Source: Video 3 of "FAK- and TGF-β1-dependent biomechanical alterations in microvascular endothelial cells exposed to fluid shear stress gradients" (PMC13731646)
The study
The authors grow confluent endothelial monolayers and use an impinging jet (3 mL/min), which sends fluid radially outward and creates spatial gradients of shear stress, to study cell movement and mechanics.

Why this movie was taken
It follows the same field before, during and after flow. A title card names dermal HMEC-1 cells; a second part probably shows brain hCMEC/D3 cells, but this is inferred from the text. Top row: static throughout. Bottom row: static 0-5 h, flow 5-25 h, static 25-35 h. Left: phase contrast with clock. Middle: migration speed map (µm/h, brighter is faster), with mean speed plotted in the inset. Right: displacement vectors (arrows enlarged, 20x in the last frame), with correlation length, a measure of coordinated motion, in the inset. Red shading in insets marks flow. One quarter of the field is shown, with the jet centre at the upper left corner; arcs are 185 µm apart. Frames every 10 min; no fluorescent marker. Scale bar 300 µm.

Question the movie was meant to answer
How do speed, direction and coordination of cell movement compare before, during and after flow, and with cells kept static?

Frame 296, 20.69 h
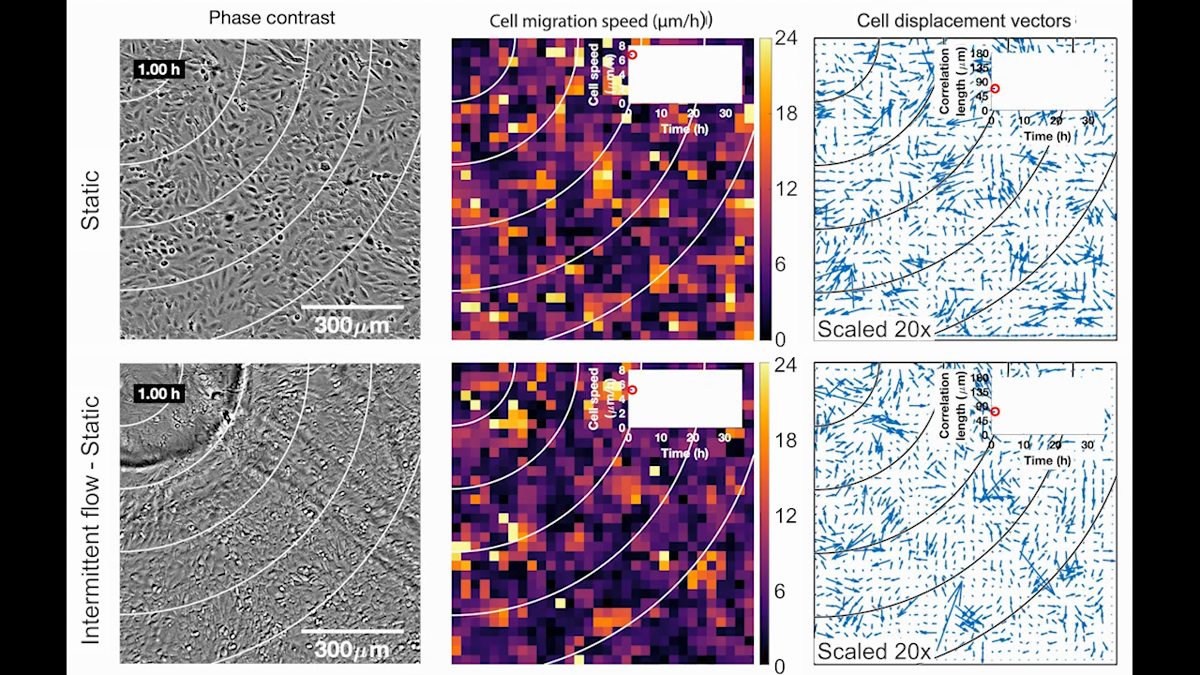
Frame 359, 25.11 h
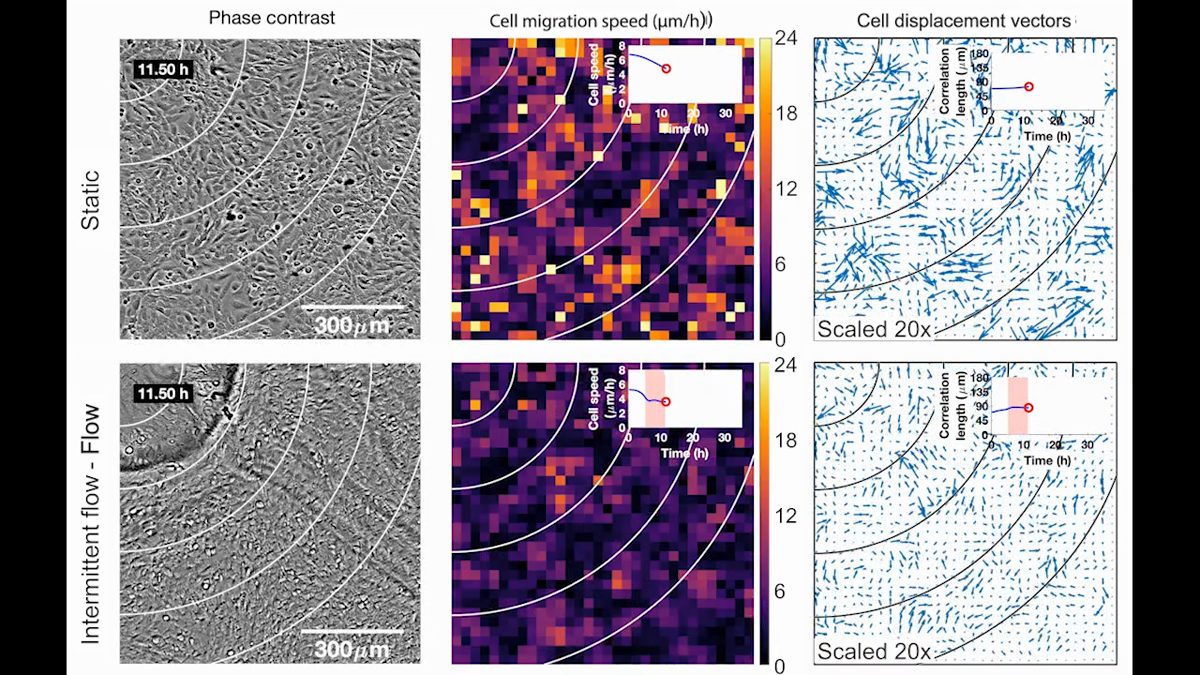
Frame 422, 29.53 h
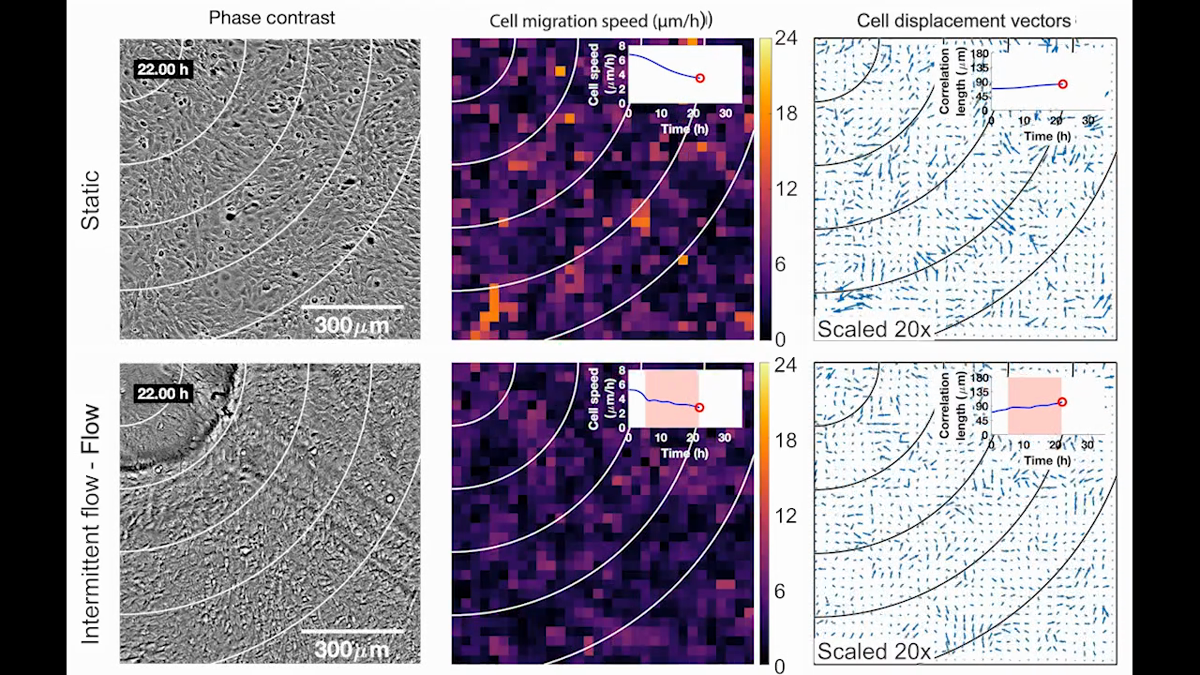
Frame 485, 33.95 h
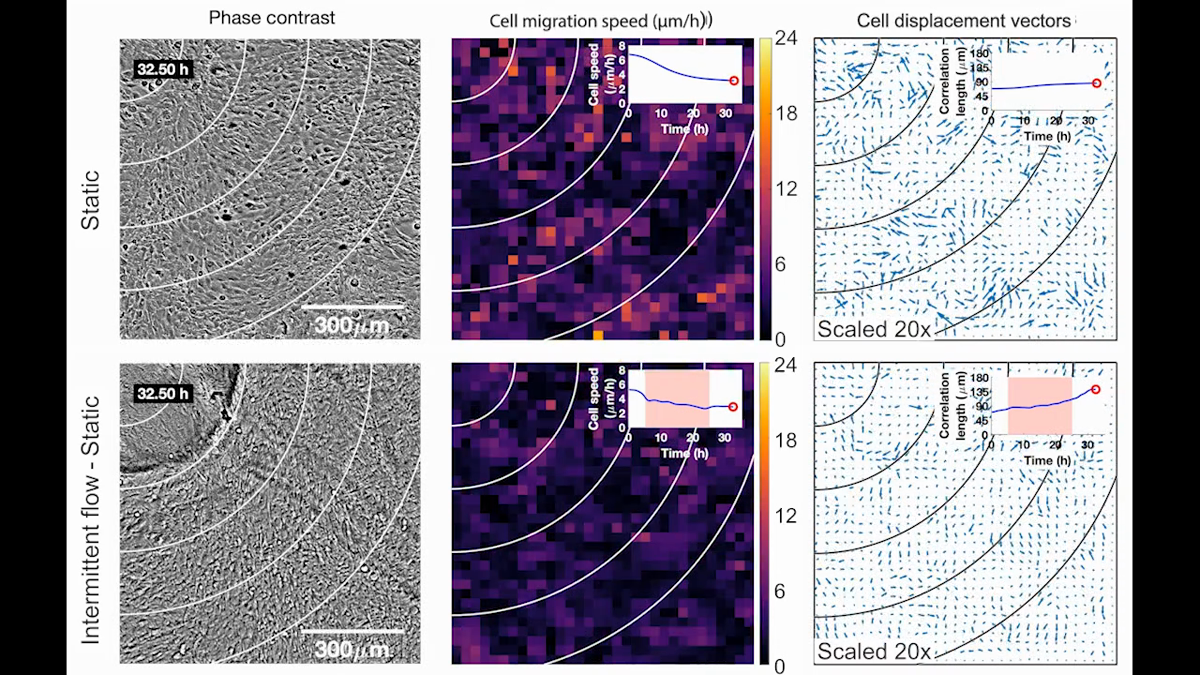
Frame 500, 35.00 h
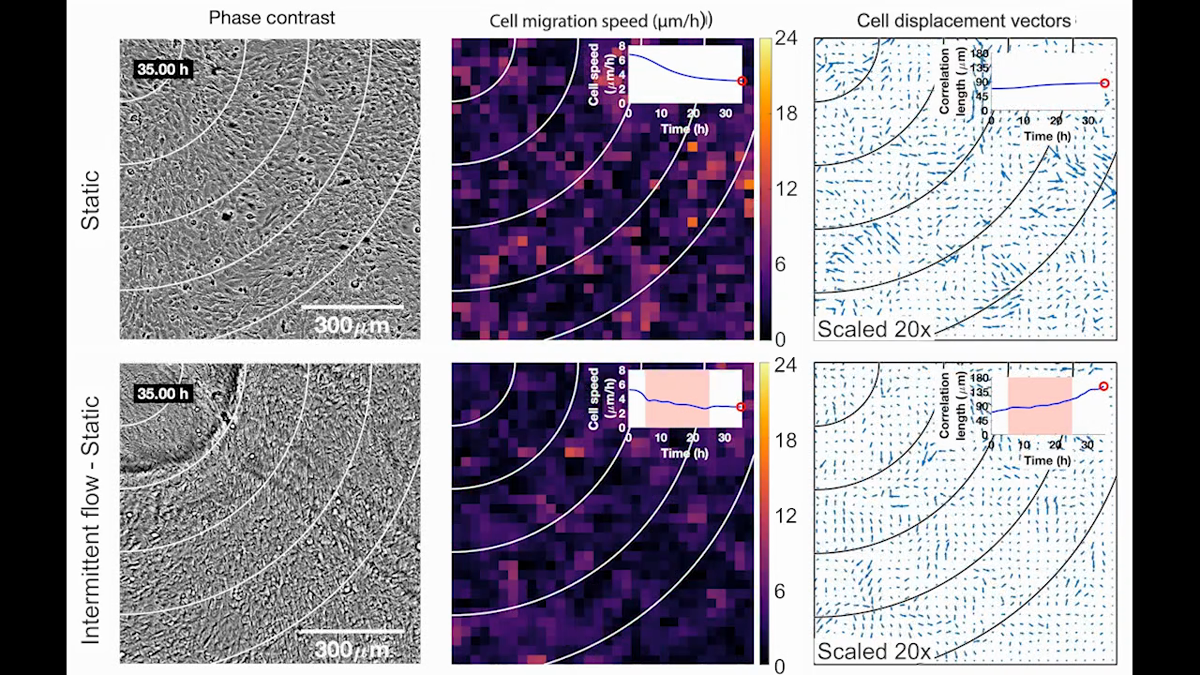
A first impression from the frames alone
At matched speed, the brain cells' coordination equals the control during early flow and departs from it only later. Seen in the insets (approximate readings): brain cells about 6 h into flow average about 3.6 µm/h with correlation length near 85 µm. The never-flowed sheet, when it has aged to about 3.6 µm/h (22 h), shows about 87 µm. After flow the former flow sheet reaches about 145-155 µm at 2.85-2.9 µm/h, while the control at 3.2 µm/h stays near 90. Inference: early flow may simply move brain cells quickly along the path that ageing or crowding follows slowly. A separate, slower process, such as junction, actin or matrix remodelling, may then add coordination. Dermal cells also leave any shared curve (about 170 µm at 2.75 µm/h against about 100 µm at 3.2 in the control), but they started higher, so their departure is harder to assign. This separates a fast brake on motility from a slow change in coupling, and time plots alone hide it. Motion shared by the whole field could supply part of the late departure.

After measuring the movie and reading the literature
Flow slows cells; coordination does not jump
In the four untreated blood-vessel cell sheets filmed before and after flow began that did slow down, the cells did not start moving over longer shared distances at that moment; a later rise in coordination followed in only two of them, both in this movie, and much of it may be motion shared by the whole field.

The first reader's plotted observation is correct, but its general reading is not. The full sequence, slowing first and coordination later, was found in 2 of 5 sheets filmed before flow, both in this movie, and in 0 of 3 elsewhere. The needed replicate traces, full-field drift registration, density matching and junction imaging were not available.

As plotted, brain cells early in flow move at 3.6-3.8 µm/h with correlation length 86 µm, against 82-84 in the never-flowed sheet aged to that speed. They part from about 15 h and end near 144 against 86, at speeds that only nearly match.

I re-measured motion from the phase images with the field mean removed. Brain correlation length was 64 before flow, 61 in early flow and 56-57 later in flow, so most of the plotted in-flow departure is shared motion: stage drift or true inward migration. After flow it reached 71-75 against 55-60. The dermal sheet slowed from 5.0 to 4.0 µm/h in an hour with length unchanged, then rose from 61 to 73-77. These late rises are fragile. Removing a linear field brings the late brain values to that sheet's own early level and leaves little dermal excess. Other lags give a small in-flow brain excess.

The firmer result is at onset. In 4 of 4 vehicle or untreated sheets with a pre-flow baseline that slowed, correlation length did not jump up. One slowing is small, one sheet lacks a static control, and a fifth sheet did not slow. A later rise occurred in 3 of 7 flow sheets, all on glass.

Early equality at matched speed did not repeat: a second brain sheet, filmed only from flow onset, had 73 µm against 57 in the nearest aged control, an inexact match. Nor is there a dependable ageing path: my brain control had shorter correlation as it slowed (r=+0.62), the dermal control none.

The paper already plots the late half, equal post-flow speed with longer correlation in three recordings. It states that both changes are immediate, which a reviewer found surprising. Main Figs 1 and 3 could not be opened. The opened literature reports speed or velocity under shear without this comparison.

Mechanism is untested. Junction or matrix remodelling is inference, and inward collective migration explains the late rise as well. Hourly replots of the authors' replicates around onset would decide.

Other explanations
1. Field-wide motion or stage drift. For: V3 brain in-flow rise is almost gone after mean subtraction (57 at 20-24.5 h), raw late 108 drops to 71, injected drift inflates length; linear-field removal brings late brain values to the sheet's own early level. Against: mean-subtracted 71-75 v 55-60 after flow; V2 brain 109 v 57 after subtraction. Mean subtraction in a quarter field also deletes genuine collective motion. 0.55 for much of the V3 brain departure.
2. Collective inward migration (reverse rheotaxis). For: radial motion -0.98±0.09 at 20-24.5 h and -1.23±0.13 µm/h at the end in V3 brain; inward motion after 25 h in Supp. Fig. 3B. Against: no consistent inward motion in my V3 dermal quarter field. 0.5, overlaps 1.
3. PIV noise hides an immediate rise. For: slower motion is noisier and fits shorter. Against: a fit with free amplitude also shows none (brain 48 to 49, dermal 51 to 49), and the estimator detects later rises. 0.2.
4. Sheet-to-sheet density, age or substrate differences. For: flow and control differ before flow (5.3 v 6.7 µm/h brain; 114 v 78 µm dermal); later rise on glass 3 of 4, gel 0 of 3. Against: does not affect within-sheet onset comparison. 0.45 for matched-speed gaps.

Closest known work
Nearest: PMC13731646 (source, opened in passages): same data, reports lower speed and higher correlation as joint acute effects, and equal post-flow speed with longer correlation. Left as new: only that, in sheets with a pre-flow baseline, correlation does not jump up when speed falls (4 of 4). PMC5543552 (opened in passages): stem-cell-derived brain endothelium, PIV speed falls to the same steady value with and without shear; no correlation length in the passages read. PMC13535327 (opened in passages): connexin 43, tractions, intercellular stress and velocity under shear; no correlation against speed in the passages read. Not opened, search openings only: PMC12518141 (ordering kinetics in endothelial layers), PMC5990758 (density sets cell velocity). Slowing with crowding and alignment over hours are established knowledge.

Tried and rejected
Dermal control speed inset could not be digitised. Lags of 10 min and 1 h with a larger window kept the late post-flow rise but disagree in detail with the 30-min result (small in-flow brain excess; brain control wandering to 147 at 1 h); reported above rather than discarded. Controls sitting at the PIV overlap floor: only partly true (floor about 55, controls 69-97). Focus change at flow stop: sharpness nearly constant. V4 timing is approximate because the file repeats frames; V4 and V5 gel speeds are near the noise. V4 brain gel shows a transient 112±8 at 8-12 h (control 99±7) and then falls. V5 drug-treated sheets also show no jump at onset (ROCK 94±11 to 63±3, FAK 55±3 to 53±3) and are not counted.

